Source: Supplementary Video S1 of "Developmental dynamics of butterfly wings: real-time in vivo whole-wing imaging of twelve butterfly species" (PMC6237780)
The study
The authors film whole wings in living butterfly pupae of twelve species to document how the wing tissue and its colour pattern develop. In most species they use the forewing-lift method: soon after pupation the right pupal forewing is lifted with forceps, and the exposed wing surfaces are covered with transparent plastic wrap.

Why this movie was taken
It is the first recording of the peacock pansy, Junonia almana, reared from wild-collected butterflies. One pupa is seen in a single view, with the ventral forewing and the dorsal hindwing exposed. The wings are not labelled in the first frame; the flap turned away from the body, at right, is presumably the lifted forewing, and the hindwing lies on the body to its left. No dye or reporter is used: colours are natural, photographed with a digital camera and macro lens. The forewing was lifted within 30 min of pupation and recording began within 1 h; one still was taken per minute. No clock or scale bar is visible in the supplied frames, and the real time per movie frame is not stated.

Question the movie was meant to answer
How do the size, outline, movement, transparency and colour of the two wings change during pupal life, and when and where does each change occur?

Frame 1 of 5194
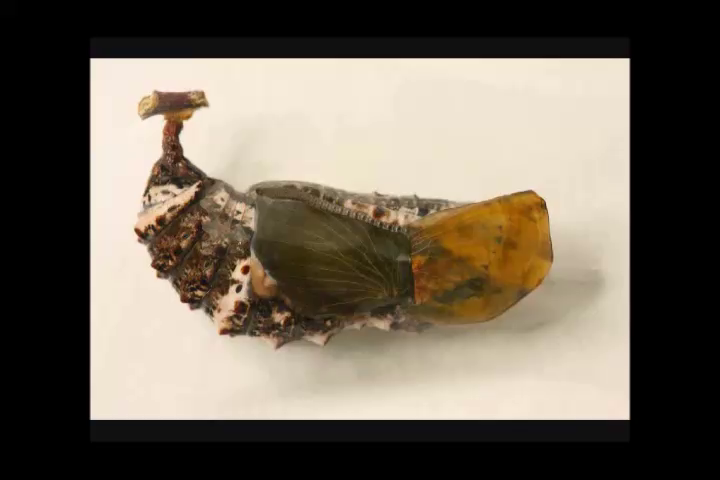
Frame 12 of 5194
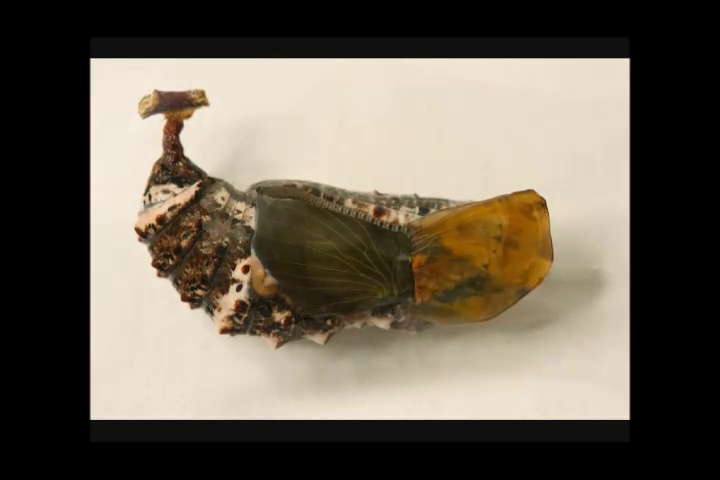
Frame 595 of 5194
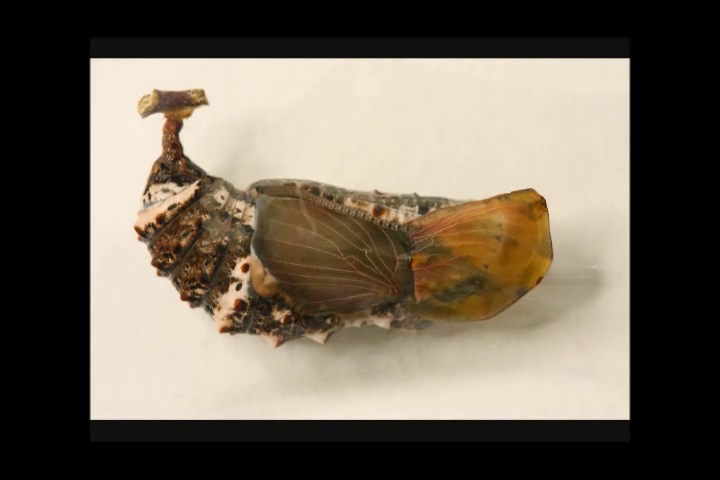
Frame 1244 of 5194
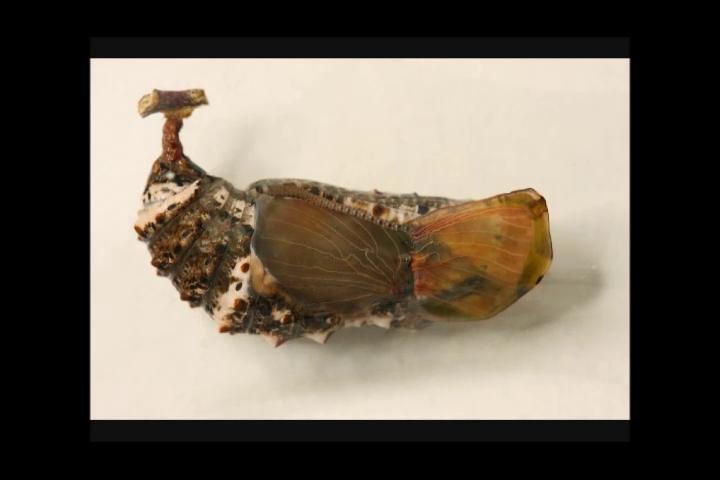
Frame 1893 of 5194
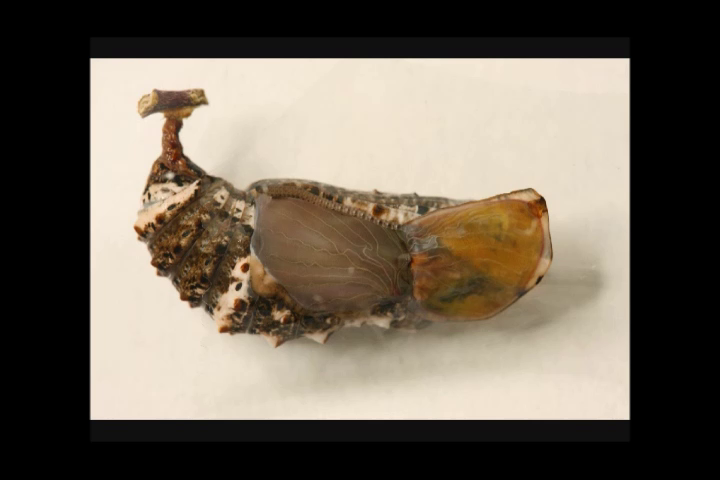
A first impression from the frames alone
A pale finger-like arc extends from the antennal edge over the hindwing, bends into a hook, and disappears. The notes do not describe this structure. It is absent at 297, nearly straight at 446 and 594, hooked by 742, a clear J at 891, and gone by 1039. It crosses the tracheae without following them and is wider and softer than any trachea, so it is not part of the air supply. It appears in the same interval in which hindwing pulsing began (about 433). A creeping fluid or gas channel between wing and wrap is the simplest reading. A migrating strand of tissue or haemolymph, a fold in detached cuticle, or a parasite are less likely alternatives that the frames do not exclude. Its hooked part overlaps the site of the future eyespot, which may be coincidence.

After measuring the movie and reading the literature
Pale hook over wing is probably stray lint
A pale hook that appears, flips and vanishes over one developing butterfly wing also lies across the pupa's antenna, so it is most likely a stray fibre in front of the animal and not a part of the wing, although a test of whether it moves with the wing was inconclusive.

The test that should decide this did not. If the pale hook lies outside the wing it might be expected to stay still when the wing jerks. Over the wing, its fitted vertical motion followed the tissue in four of five jerks. A static hook added to 13 hook-free jerks also produced false motion of similar relative size, the horizontal fits disagreed in the two largest jerks, and over the antenna the hook stayed within about 0.2 pixel in all five. I count the test as inconclusive and have lowered my confidence accordingly.

What is seen is one object in one movie of Junonia almana. It is absent at frame 307 and complete at 316, changes pose between 757 and 766, and is gone between 946 and 955. All three changes are finished within nine frames, roughly 18 minutes by my estimate. The first reader's finger that grows and then bends is not what the denser series shows: the hook is there from its first frame, curling left, and is later replaced by one of nearly equal length curling right.

Its position is the strongest evidence. In both poses it continues beyond the wing, across the antenna and neighbouring appendages to the pupa's outline. There it adds 18 to 20 grey levels, against less than one for the same mask moved sideways, and the texture beneath remains visible. This is hard to reconcile with a strand inside the wing.

It is several times wider than a trachea, which suits an out-of-focus thread but could also be true width. That it is a fibre, how high it lies and what moved it are untested.

The companion J. almana movie has a curled white fibre over the hindwing, but it is sharper and changes gradually, so it shows that such fibres occur and is not a repeat. None of the five other movies showed this hook; four were only sampled.

The source paper prints the hook in Fig. 1a, absent at panel 601 and present at 701, without comment in the passages read. Figs 3 and 4 name dust on the cover film, and an earlier paper uses artifactual objects as reference points.

I put a stray fibre at about 82%, a feature of the wrap or trapped fluid at 12%, and something in the animal at about 3%. Nothing links it to pulsing or to the eyespot. Its use is as a caution when measuring this region between frames 316 and 946.

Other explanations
1) Crease, reflection or fluid/gas channel in or under the wrap, about 12%. For: outside the wing, and could move with it, as 4 of 5 vertical fits allow. Against: near-equal length in two oppositely curled poses, abrupt arrival, flip and loss, no trace left. 2) Strand in the wing or an organ seen through it, such as a Malpighian tubule, about 3%. For: the same 4 of 5 fits. Against: equal veil over antenna and appendages in 2 of 2 poses, where it does not move with the wing. 3) Fold in detached cuticle, about 1%. Against: crosses several body parts and leaves no trace. 4) Live animal or parasite outside, about 1%. Against: no progressive movement within either pose. 5) Splice or compression artefact, under 1%. Against: persists over about 70 kept frames and is in the published figure. Link to the eyespot or to onset of pulsing: no support; arrival precedes the 433 jerk by over 100 frames.

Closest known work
PMC6237780 (source, passages and figures opened): same: foreign particles on the cover film, named as dust; differs: this blurred object that changes pose is printed but not described. PMC3931798 (opened by keyword): J. orithya hindwing imaging with 'artifactual objects that can be used as physical reference points', and contraction pulses; differs: no such object in the passages read. PMC8320941 (opened by keyword): Z. maha under cover glass and wrap; no dust passage returned. Searches gave nothing closer by title and opening. What is left as new: nothing biological; only the note that the object in Fig. 1a is not wing tissue.

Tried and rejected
Organ seen through the clear wing, my first idea, set aside once the arc was seen over the antenna. Jerk test, four versions: pattern tracking and stem centroid, contaminated by crossing tracheae; edge regression, arc 0.07, 0.38, 0.58 of the reference motion against tracheae 0.74-0.93; joint fit with positive and static-arc controls, inconclusive and mostly against stillness over the wing. Stem-only fits gave implausible values (1.42 px at 469) and are discarded. Difference images at 433, 469 and 505 showed no clear arc outline, which is weaker evidence than the fits. Blending fits over the wing gave inconsistent zero-contrast levels (67-128 in the arrival fit). One mask in a check leaked (2833 px), discarded. The S2 fibre was expected to flip in steps; its frame-to-frame correlation stayed at or above 0.85 apart from a field shift at 739, so it changes gradually. The automatic search finds the 3 main-movie events but mostly glare and body motion elsewhere.

